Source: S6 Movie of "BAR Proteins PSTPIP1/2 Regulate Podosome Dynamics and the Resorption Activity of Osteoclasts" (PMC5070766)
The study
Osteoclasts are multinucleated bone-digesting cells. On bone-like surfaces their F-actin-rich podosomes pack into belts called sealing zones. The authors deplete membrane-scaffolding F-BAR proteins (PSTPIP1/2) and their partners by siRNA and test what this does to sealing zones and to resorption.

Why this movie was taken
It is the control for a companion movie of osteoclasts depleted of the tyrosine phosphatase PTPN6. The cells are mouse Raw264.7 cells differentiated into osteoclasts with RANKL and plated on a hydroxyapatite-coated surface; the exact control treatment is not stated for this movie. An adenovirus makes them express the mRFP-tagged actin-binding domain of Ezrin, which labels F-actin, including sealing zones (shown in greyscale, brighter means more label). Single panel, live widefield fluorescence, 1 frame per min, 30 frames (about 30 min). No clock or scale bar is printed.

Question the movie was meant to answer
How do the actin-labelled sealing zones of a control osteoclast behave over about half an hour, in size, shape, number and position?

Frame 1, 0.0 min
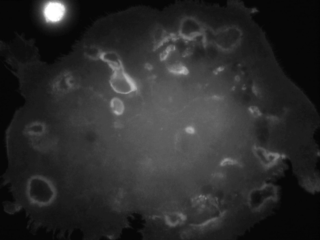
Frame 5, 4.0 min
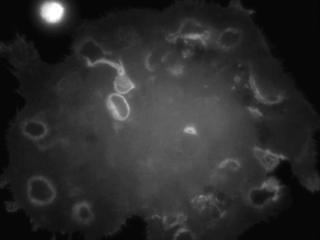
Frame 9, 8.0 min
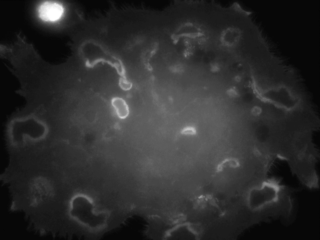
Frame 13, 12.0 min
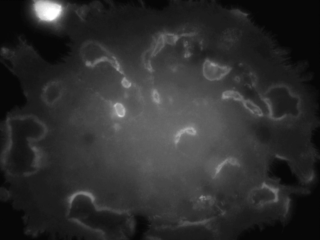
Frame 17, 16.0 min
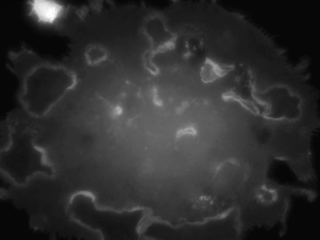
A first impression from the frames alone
Sealing zones form and grow along persistent granular islands but rarely enter them. The osteoclast keeps clumps of granular F-actin in nearly fixed places for the whole movie, two of them in unusually dark surroundings. Belts next to them are born, collapse and merge: the half-moon belt forms between two islands, the upper chain lies along one, and the upper wall of the merged belt ends along it. None clearly sweeps across an island. The notes list the lower cluster and one restrained wall; the shared pattern is new. A testable guess is that these are places where earlier resorption or a coating defect removed the hydroxyapatite, so the cell makes loose podosome clusters there and packed belts only on the surrounding mineral. The cell's own past resorption would then shape where later belts can run.

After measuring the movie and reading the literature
Stationary actin-speckled patches that actin belts skirt
In one control bone-digesting cell, three of three outlined patches of speckled actin stay in place for half an hour while actin belts come and go beside them and touch only their edges, but no patch is clearly avoided beyond chance and nothing in the movie shows what lies beneath them.

The test that the first reader's explanation needs, whether mineral is missing under the patches, cannot be run: there is one actin channel, no depth and no mineral image. The claim that belts avoid the patches could be tested and is equivocal.

What is seen: in this one cell, three of three outlined patches stay within 1 pixel for 30 frames while belts appear, merge and vanish around them. Two hold round voids of about 3-4 um with bright specks; the third is mostly granules. The third keeps much of its pattern from start to end (0.60), the second some (0.43), the first almost none (0.09). Only the third exceeds the 95th percentile of random areas at every time lag. Podosomes on glass have a 2-4 min half-life, so the third patch's granules are unlikely to be single podosomes, though clusters with internal turnover remain possible.

Belts covered 7-28% of each patch core over the movie and at most 13% in one frame. Against avoidance: zero of three patches are unusual for their distance from the cell edge (P 0.18-0.43), belts overlap the edges of two, and the half-moon tip reaches a void. For it: taken together and matched for nearby belts, the three are emptier than expected (P 0.017), but two other comparisons give 0.06 and 0.115. I drew the outlines on the full movie, which favours avoidance. Pixels beside patches are slightly more occupied by belts (0.31 against 0.235), but long stays are not more common, so patches as guides are not supported.

None of five other movies shows such patches. In S11 a ring recurs between two smooth voids but overlaps one edge; in S8 granules appear where a belt breaks up.

Local obstruction by clustered vacuoles, nuclei, particles or lumps is my preferred account (about 45%, inferred). Chance and outline choice follow closely (35%); mineral loss and belt remnants get about 10% each. Fig 3A shows clusters of round discs that exclude PTPN6, so nuclei are a live option.

Fig 3C shows the same cell with the patches visible and unlabelled; no passage I read mentions them. The nearest known result, PMC3230604, shows that non-adhesive gaps of about 1 um block sealing-zone growth. On dentin a belt can attach inside an existing trail (PMC3827903). What is left as new is only a description of stationary granular patches in one cell. A nuclear or vesicle dye, a z-stack and reflection imaging of the mineral would decide.

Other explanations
1. Chance plus outlines drawn in belt-free gaps (about 35%). For: 0 of 3 patches unusual at matched edge distance (P 0.18-0.43); joint P moves from 0.017 to 0.115 with the null; one cell. Against: the joint core/ring contrast is low under all three nulls (0.28 versus about 0.8, P 0.013-0.057).
2. Mineral loss or coating defect with loose podosome clusters on bare areas (first reader's guess, about 10%). For: a review states that cells on apatite form sealing zones and those on glass form podosome belts (PMC5979552); non-adhesive gaps of ~1 um can block sealing-zone growth (PMC3230604); Fig 5A control discs show digested areas after 48 h. Against: no mineral channel; discrete round voids are not its obvious sign; I3 granules outlast single podosomes; on dentin one side of the actin ring attaches inside the existing trail (PMC3827903).
3. Remnants of collapsed belts (about 10%). For: S8. Against: present at frame 1 and for 30 min, while 3 of 4 belt boxes lost their texture by lag 10 (at most 0.15); the half-moon box kept 0.42.
Artefact checks: local shift at most 1 px; saturated pixels at most 152 per frame, falling to 0; mean brightness varies about 12%, with dimmer frames 20-23 and 29. None of these produces the patches.

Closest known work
Nearest: PMC3230604 (opened, passages). On patterned substrates sealing-zone growth is arrested locally at non-adhesive barriers, gaps of ~1 um can block growth and fusion, and edges arrested at boundaries are more stable. Same: a local feature limits belt growth. Different: engineered glass patterns and a known barrier; here a mineral coating and unidentified patches, and no clear extra stability beside them. Left as new: only the description of three stationary granular patches under one cell; their effect on belts is not established.
PMC5979552 (review, opened, passages): cites Saltel 2004, which I did not open, for sealing zones on apatite and podosome belts on glass. Different: separate cells on large halves, not patches under one cell.
PMC3827903 (opened, passages): in trails one side of the actin ring attaches outside the margin and the other to the wall inside the trail. Same: earlier resorption shapes belt position. Different: deep dentin trails, and the belt uses resorbed surface.
PMC5482982, PMC1779809, PMC9255968: search abstracts only.

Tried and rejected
Frame 1 to frame 30 correlation did not separate patches from random areas, since cell-edge and belt structures also persist. An early-late texture map meant to find patches without drawing them also lit up stable belts and cell edges, so unbiased outlines were not obtained. Void blob counts were unreliable and are not used. The first random-placement run returned nothing and was rerun. Longer belt stay beside patches: no longer tail, slightly higher occupancy, not significance-tested. Mineral, depth and vesicle or nuclear identity cannot be tested with this single actin channel.

